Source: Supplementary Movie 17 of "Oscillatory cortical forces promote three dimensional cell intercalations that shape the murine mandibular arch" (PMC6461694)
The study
The authors image live, intact mouse embryos at about the 19-21 somite stage (around E9.0-9.25) by light sheet microscopy, and ask how cells behave in different regions of the mandibular part of the first branchial arch as it takes shape.

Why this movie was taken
It belongs to a set showing small groups of mesenchymal cells from different regions of the arch. The text cites this one for the distal region; its own full legend was not available. It appears to be a 3D rendering of a few nuclei labelled green by H2B-GFP (a histone fusion that marks chromatin), with no mutation or drug mentioned. Single panel inside a box with axes in µm (X about 45, Y about 60, Z about 30). The printed clock runs from 00:00:00 to 02:45:00, read as h:min:s. The box is seen from different angles, so the viewpoint changes. The frame interval and the orientation of the arch are not certain.

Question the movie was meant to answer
How do neighbouring mesenchymal nuclei in the distal arch change position relative to one another over time, if at all?

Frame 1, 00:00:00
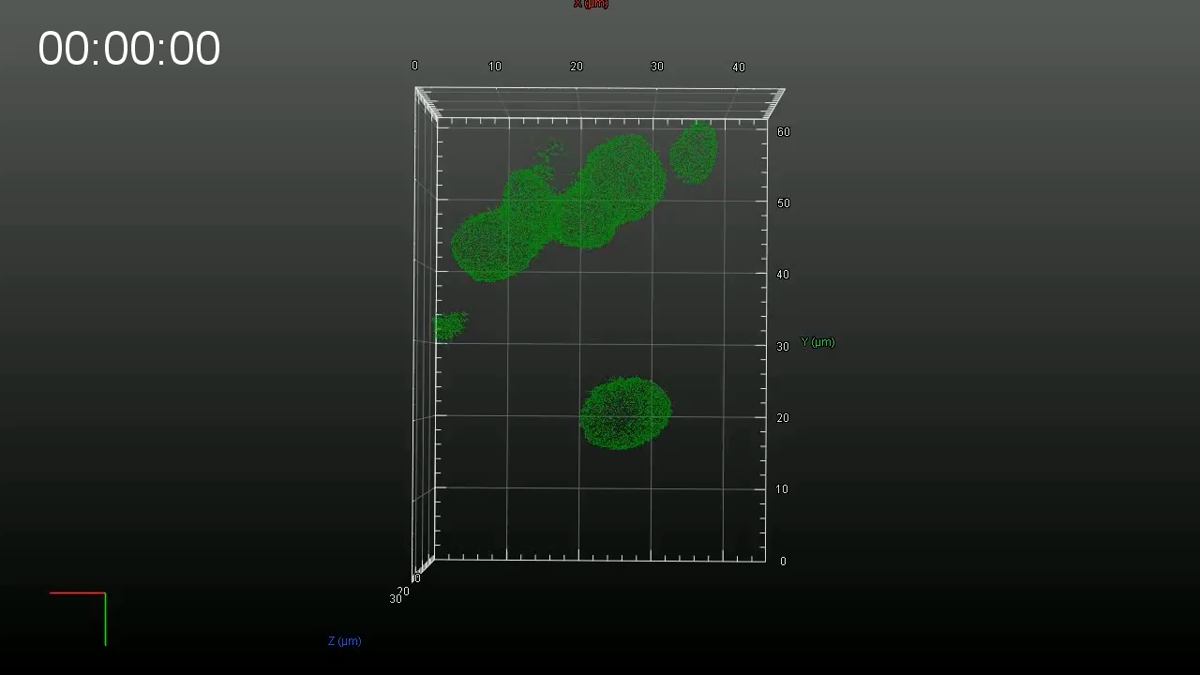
The mandibular arch at this stage is a bud of loosely packed mesenchyme, mostly cranial neural crest cells around a mesodermal core, wrapped in epithelium. From other work, these cells sit in extracellular matrix, contact one another through protrusions, divide often, and respond to epithelial signals such as FGFs, BMPs and endothelin. The arch can change shape through division, oriented growth or cell rearrangement. Here H2B-GFP reports only chromatin, so each nucleus stands in for its cell, and the test is whether distal neighbours keep their places or exchange them.

At the start, the cells appear to be in interphase: their nuclei have smooth, rounded outlines, with no condensed plate or separating pair evident. About four nuclei form a chain that merges in this view, though nuclei at different depths could overlap without their cells touching. Another lies just beyond the chain's end, and a single oval nucleus, roughly 12 by 10 µm, sits nearly two nuclear diameters away from the chain. That gap is probably not empty tissue, since cytoplasm, matrix and any undisplayed cells are invisible; the small fragment at the box edge is probably a nucleus cut by the crop. One frame gives spacing, not movement, so this arrangement is the baseline for judging neighbour exchange.

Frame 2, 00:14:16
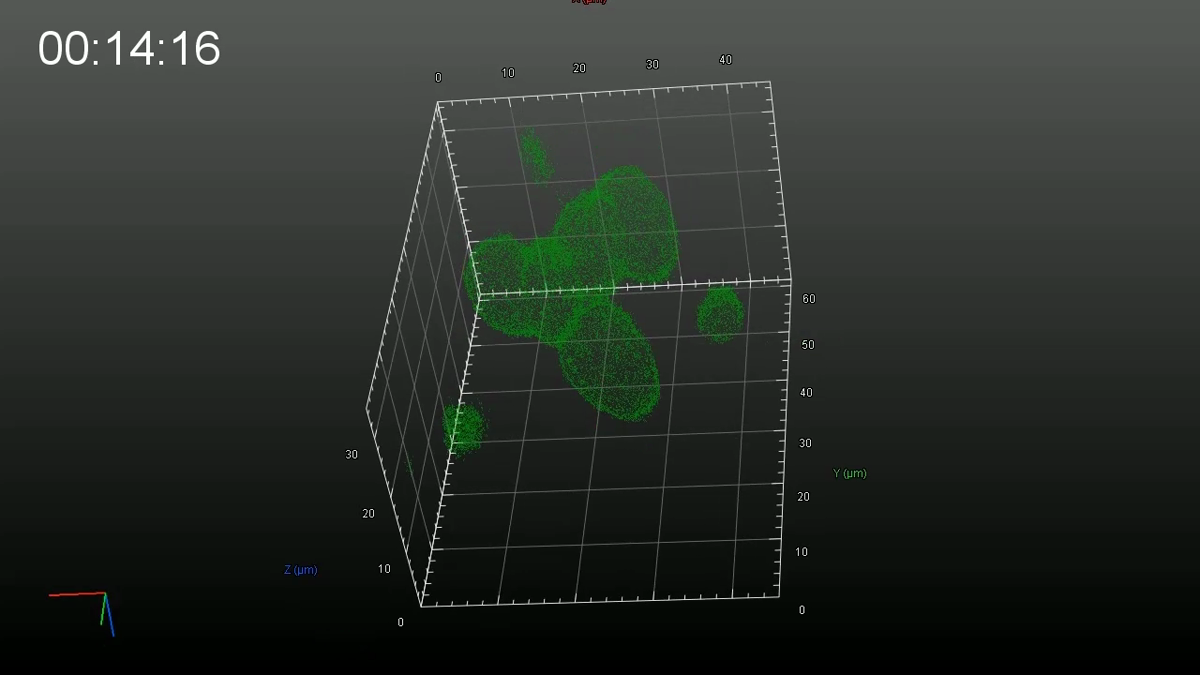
The distal mesenchymal cells show no clear neighbour exchange over these 14 minutes. The lone nucleus now seems to touch the chain, but the box has been tilted, which foreshortens the gap between them along Y and brings the lone nucleus's own depth into view. The axes allow it to keep nearly its original place, so the gap has probably not closed. Its longer outline probably reflects that depth dimension, perhaps exaggerated by poorer axial resolution, rather than a cell stretching to migrate.

The chain nuclei keep roughly the same order, and none shows condensed or separating chromatin, so there is no sign of division. The tilt also corrects my earlier reading: the nucleus "just beyond the chain's end" appears to lie at a different depth, so it is farther from the chain than it first looked. That fits loosely spaced mesenchyme holding its arrangement, though small displacements would be hidden by the rotation.

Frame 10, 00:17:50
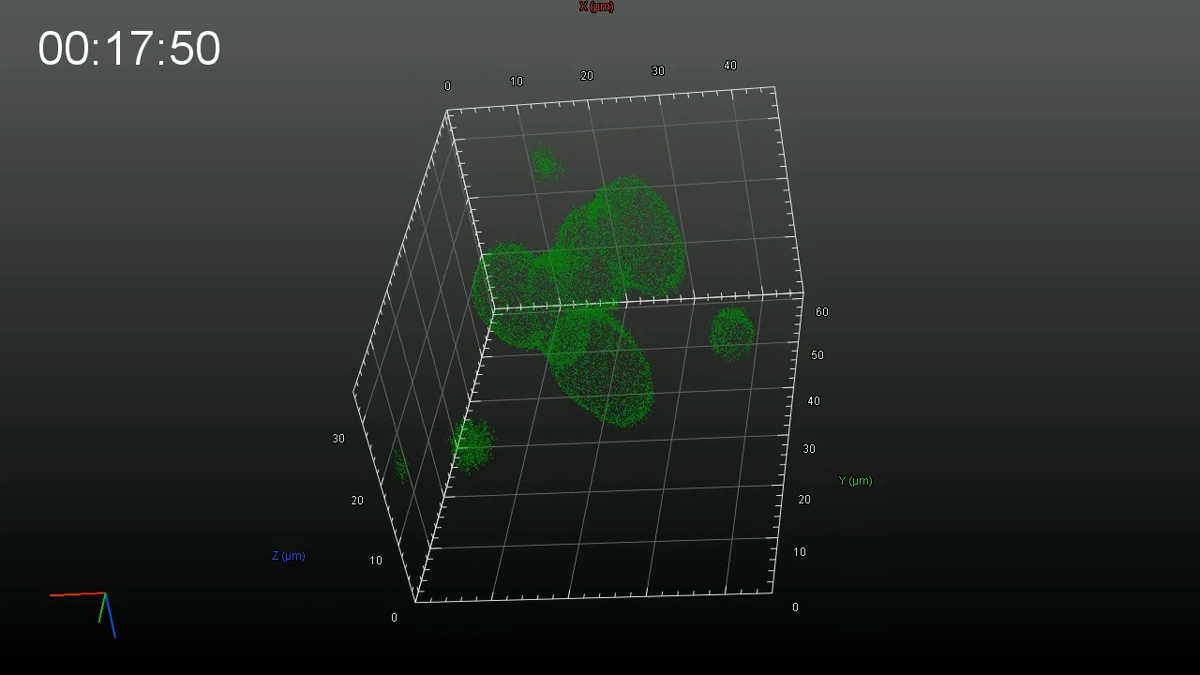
The distal mesenchymal cells keep their neighbours over these three and a half minutes and are carried together by about 2 µm at the end. Until then the nuclear outlines stay almost fixed while the view turns slowly, so most of the interval probably shows one recorded volume and says little about motility. The chain nuclei stay in the same order, and the elongated nucleus still lies beside the middle of the chain. Its overlap with the chain grows mostly with the turn, so it does not show the cells coming together.

The next volume then probably arrives in the last frame. Both ends of the chain and the elongated nucleus shift the same way, by more than the turn of the view can explain. Growth of the arch or drift of the embryo would move them all like this, whereas cells crawling independently would not. At the same step, the notch between the two nuclei at the chain's far end sharpens and the faint fragment above them shrinks, which may be slight nuclear jostling or a change in signal or cropping. No nucleus shows condensed or separating chromatin, so there is still no sign of mitosis.

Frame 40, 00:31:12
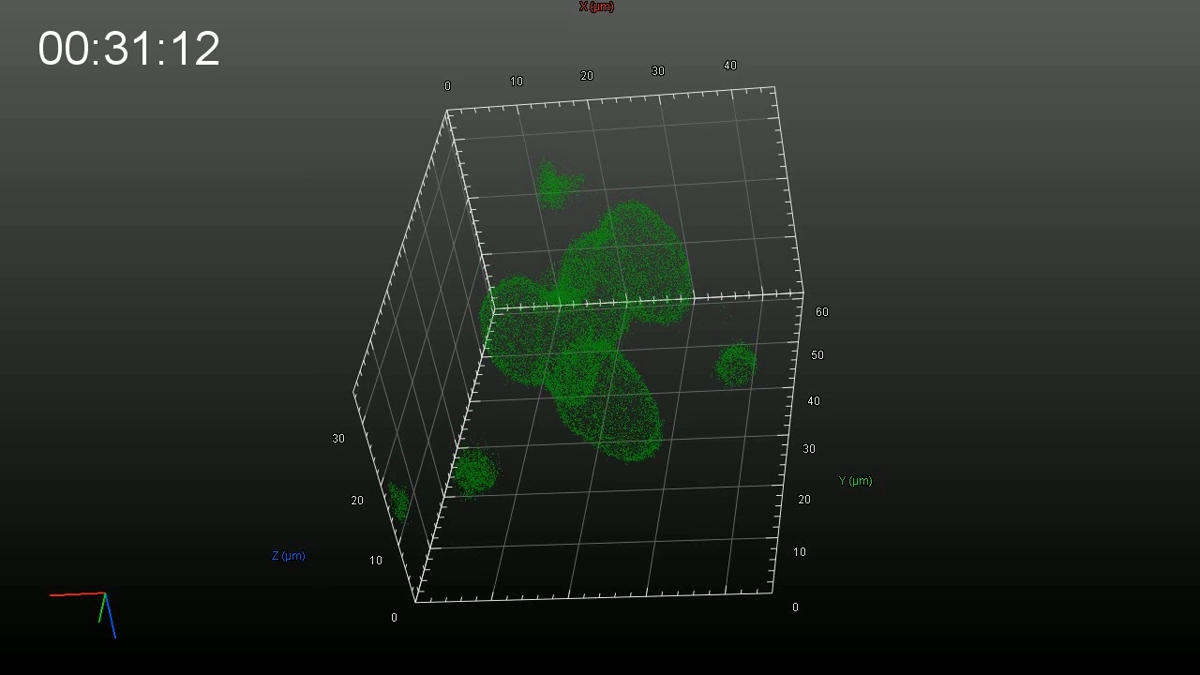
The distal mesenchymal cells move together while keeping their neighbours. With the view now fixed, all the nuclei, including those well apart from the chain, shift the same way within the box by several micrometres, probably 6-7 µm if the shift lies along Y. Chain order is unchanged, and the elongated nucleus still lies beside its middle. Independent crawling would scatter the directions, so this shared shift probably reflects the arch growing or the whole embryo drifting. Without a landmark outside the group, the movie cannot separate the two.

The shift comes in similar steps every four to five minutes, which supports the earlier reading that each step is a new recorded volume. The fragments near the box edges change size, probably as nuclei drift through the crop.

Within the group, the contours between chain nuclei alter slightly, consistent with small jostling or deformation but not exchange. None shows condensed or separating chromatin.

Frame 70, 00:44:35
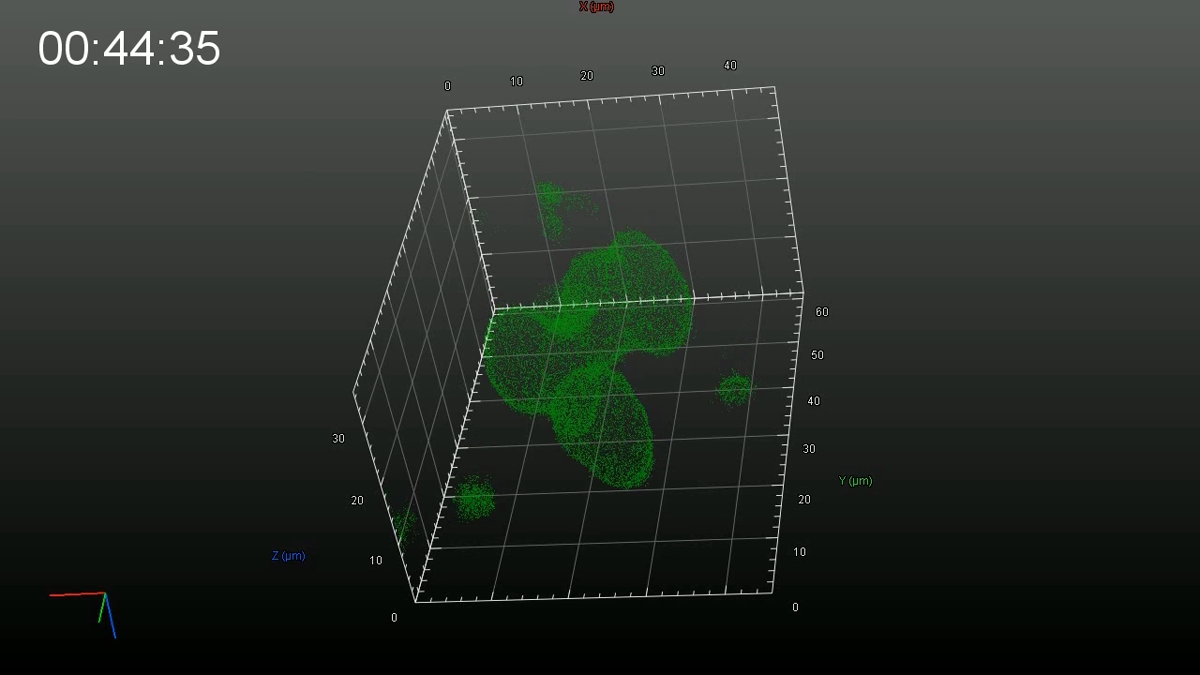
The distal mesenchymal cells keep being carried together, with no neighbour exchange. All the nuclei, including the separate fragments, move the same way by about another 5 µm if the shift lies along Y, again in steps some four to five minutes apart. Chain order is unchanged, so arch growth or embryo drift still explains most of the movement better than independent crawling.

Beneath that shared motion, the nuclei adjust locally. The elongated nucleus turns slightly, its free end swinging back toward the chain's long direction, and the overlap between the nucleus at one end of the chain and its inner neighbours becomes more distinct. Probably cytoskeletal pulling or pressure from neighbours rotates and nudges nuclei within cells that stay put, though overlap in projection does not prove contact.

Several fragments shrink or fade, including the one beyond the elongated nucleus. They are probably nuclei leaving the crop, and nothing here establishes cell death. No intact nucleus shows mitotic condensation.

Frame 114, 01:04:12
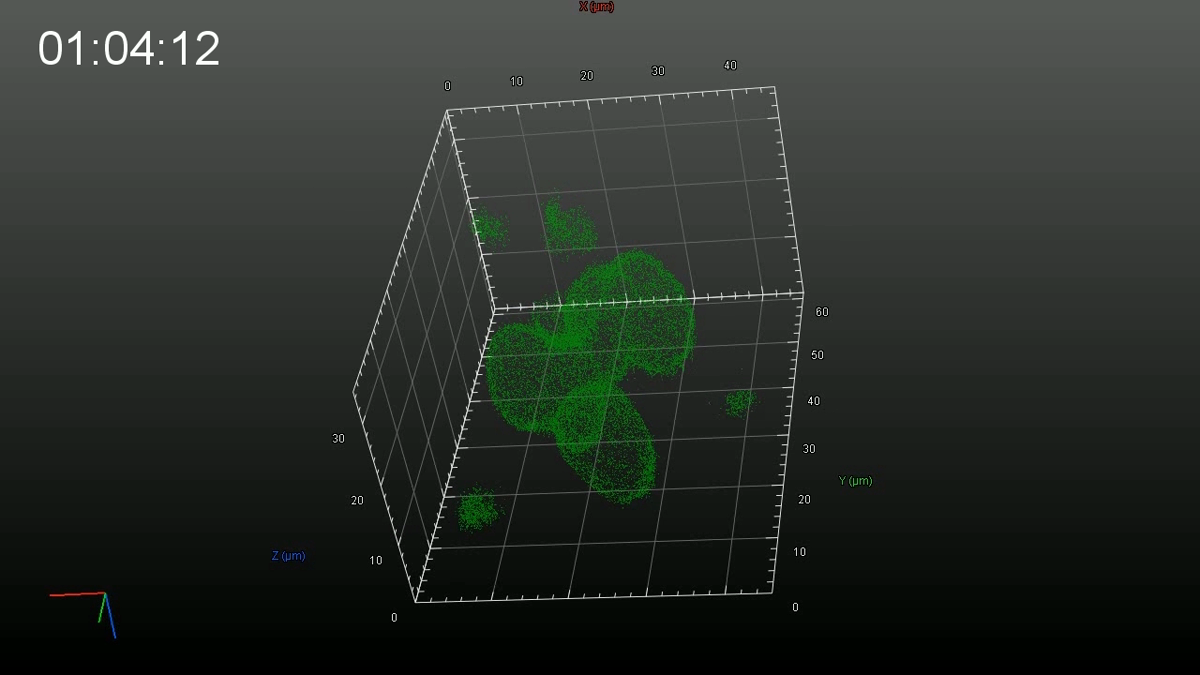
The distal mesenchymal cells are still carried together and keep their neighbours. The nuclei shift the same way by roughly 3-4 µm if the motion lies along Y, less than in the previous, shorter interval, but mostly because only two new volumes arrive here, each held for about seven and a half minutes. The first step is as large as those before it, about 2 µm, and the second is somewhat smaller. The apparent slowing is therefore at least partly a matter of how the volumes were displayed. Chain order is unchanged and the elongated nucleus stays beside the chain's middle, so arch growth or embryo drift remains the likelier explanation than independent crawling.

Within the group, the nucleus at one end of the chain becomes rounder and more distinct as the cleft beside its inner neighbours deepens, and a sparse rim of another nucleus becomes visible in that cleft. Cells probably loosen or turn slightly against one another as they pull on matrix and neighbours, without trading places.

A new fragment appears at the trailing side and one at the leading side disappears, which supports nuclei passing through the crop. None shows mitotic condensation.

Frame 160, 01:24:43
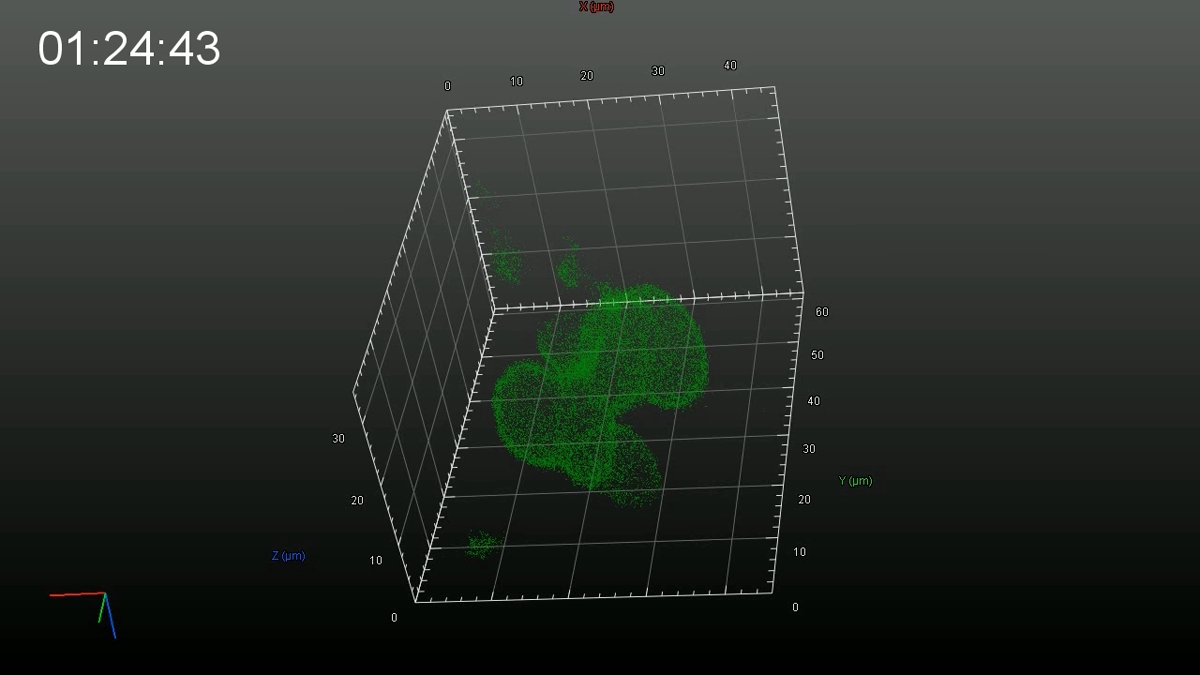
The distal mesenchymal cells are again carried together. The main chain nuclei and the separate fragment on the leading side shift the same way by roughly 7 µm if the motion lies along Y, in steps of about 1-2 µm after a brief hold. Chain order is unchanged, so arch growth or embryo drift still explains this better than independent crawling.

The elongated nucleus seems to be the exception. Its free end stays almost fixed while the chain advances over its other end, so its visible length shortens and its free rim becomes sparse. The shared motion has carried it to the leading face of the crop, at Y = 0, and its free end stops about where that face lies. The nucleus is therefore most likely moving with its neighbours and being cut off as it leaves the volume, not held back by matrix, and the growing overlap is no evidence for rearrangement.

Another small nucleus is now more exposed beside the junction of the larger two. It is sparse, as expected of a nucleus cut by a crop face, so its appearance probably reflects entry into the volume and not exchange. No mitotic condensation is evident.

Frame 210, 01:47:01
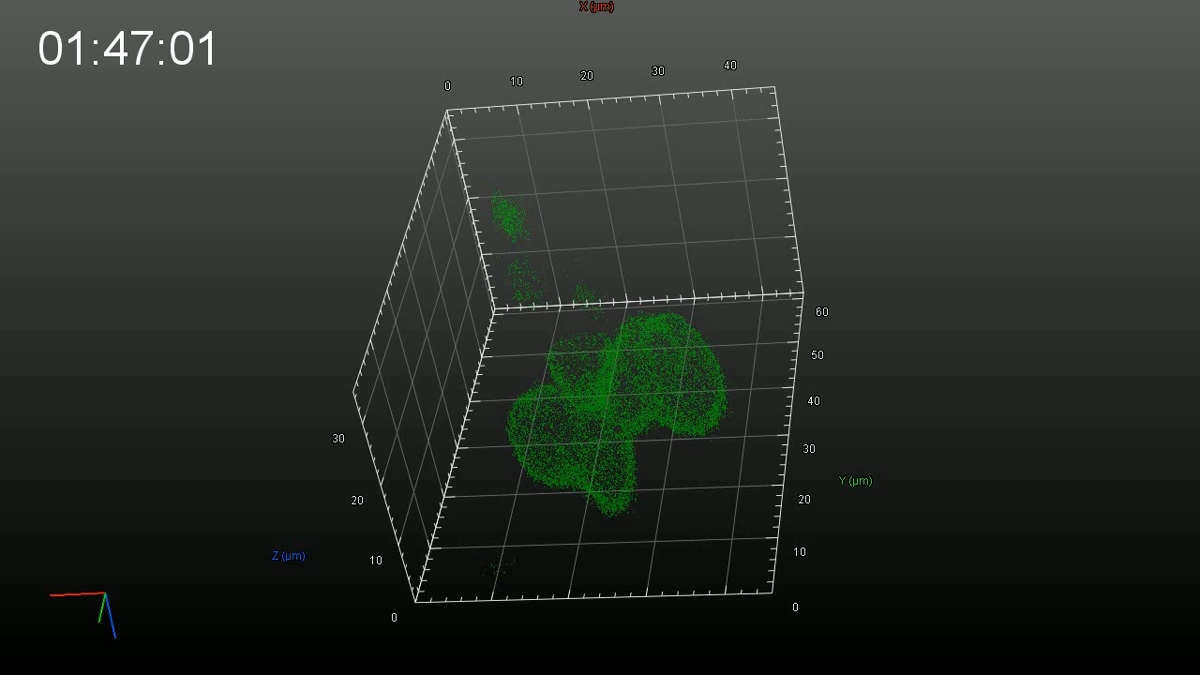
The distal mesenchymal cells are still carried together, and the chain keeps its order. Its nuclei shift roughly 5-6 µm along Y, if that is the axis, with about 3 µm along X, so the sideways share of the motion is growing. Arch growth or embryo drift remains the simplest account.

The elongated nucleus fades steadily from its free end and is gone by about 01:38, without visible condensed chromatin or bright fragments. That supports my reading that it was leaving through the leading face of the crop, and argues against a cell moving into the chain. The leading fragment also disappears while a trailing one grows, as expected for passage through the volume.

The nucleus it overlapped now stands out as a tapered lobe beside a deeper cleft, partly because it is unmasked and probably also because it turns or deforms slightly. A gap beside the small, sparse nucleus opens and closes again, so it is not lasting separation. No mitosis is evident.

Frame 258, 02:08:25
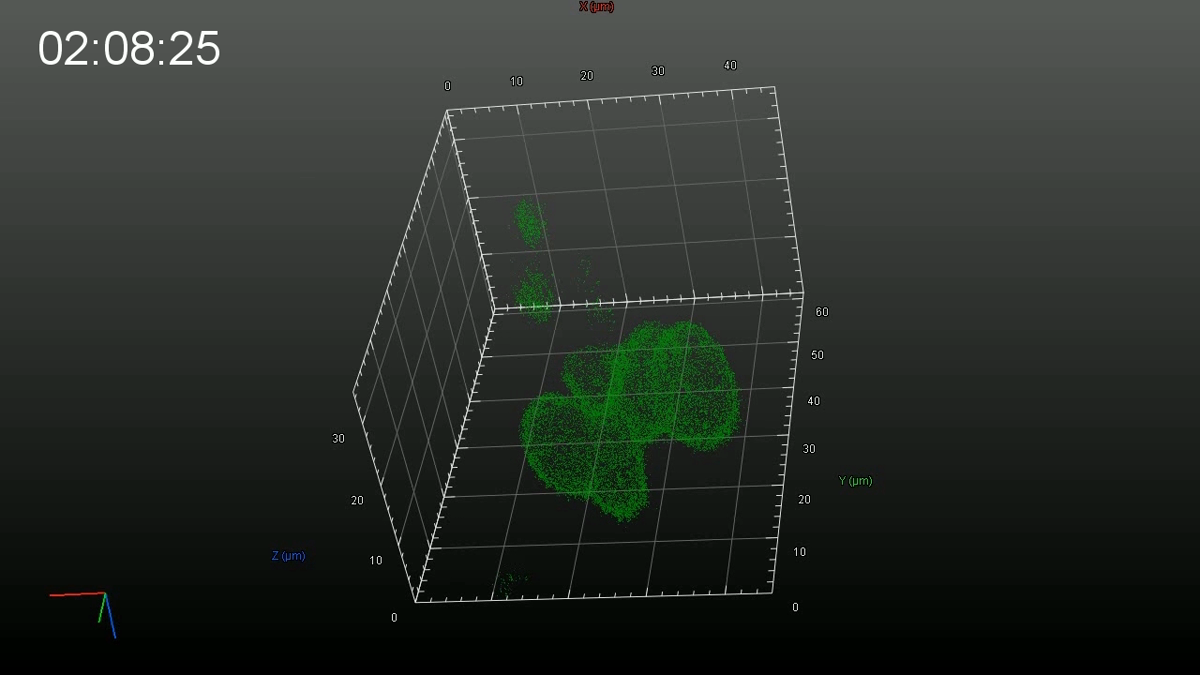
The distal mesenchymal cells keep their neighbours, but the shared movement slows and changes direction. The chain nuclei move about 2 µm along X and a little less along Y, where the advance along Y had been much the larger, and the separate fragments shift in a similar direction. Embryo drift could change course like this as readily as arch growth could, so this motion is weak evidence for directed tissue movement.

Within the chain, the large far-end mass resolves into two overlapping, rounded outlines after about 02:01, with a notch between them. These are probably the two neighbours seen there earlier, turning or sliding slightly so that they overlap less. Division is unlikely, because no condensed plate or separating chromatin precedes the notch and both outlines stay broad. At the other end, the tapered nucleus broadens and its cleft becomes shallower, so the deepening I noted last time was not lasting separation. Local contours therefore loosen and close reversibly, consistent with jostling in place rather than exchange.

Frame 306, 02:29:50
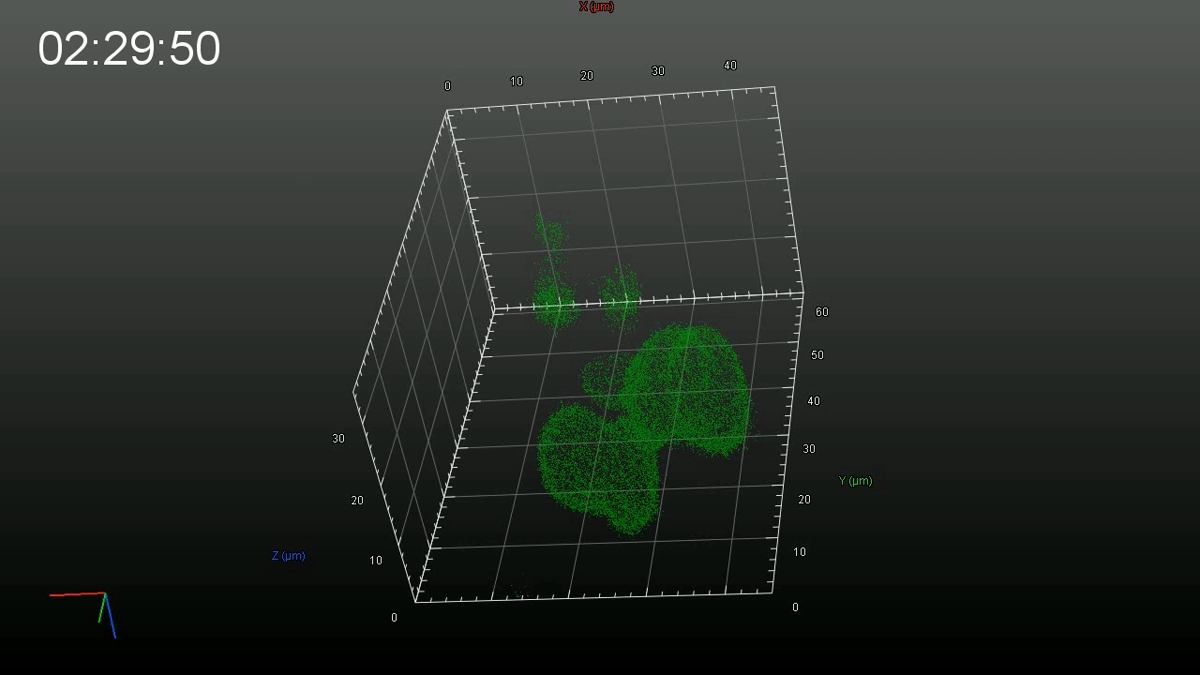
The distal mesenchymal cells still keep their neighbours, and their shared drift continues slowly. The chain moves about 2 µm along X, and its tapered end also moves 2-3 µm along Y, while the far end barely advances that way. The cleft between the two halves of the chain therefore widens by a micrometre or two. These cells are probably loosening slightly within the matrix or turning as a group, and the amount is too small to count as exchange.

The far-end pair again merges into one smooth outline, its notch filling in by about 02:22. This reversal argues further against division and fits two nuclei turning or sliding in projection.

The small, sparse nucleus beside the junction travels with the group, and a clear gap opens between it and the tapered half. Less of it shows where it overlaps the far pair, and it may be cut by a crop face. Separate fragments dim together, then two strengthen together at the end, which suggests shifting depth or signal rather than independent cell behaviour. None of the chain nuclei shows mitotic condensation.

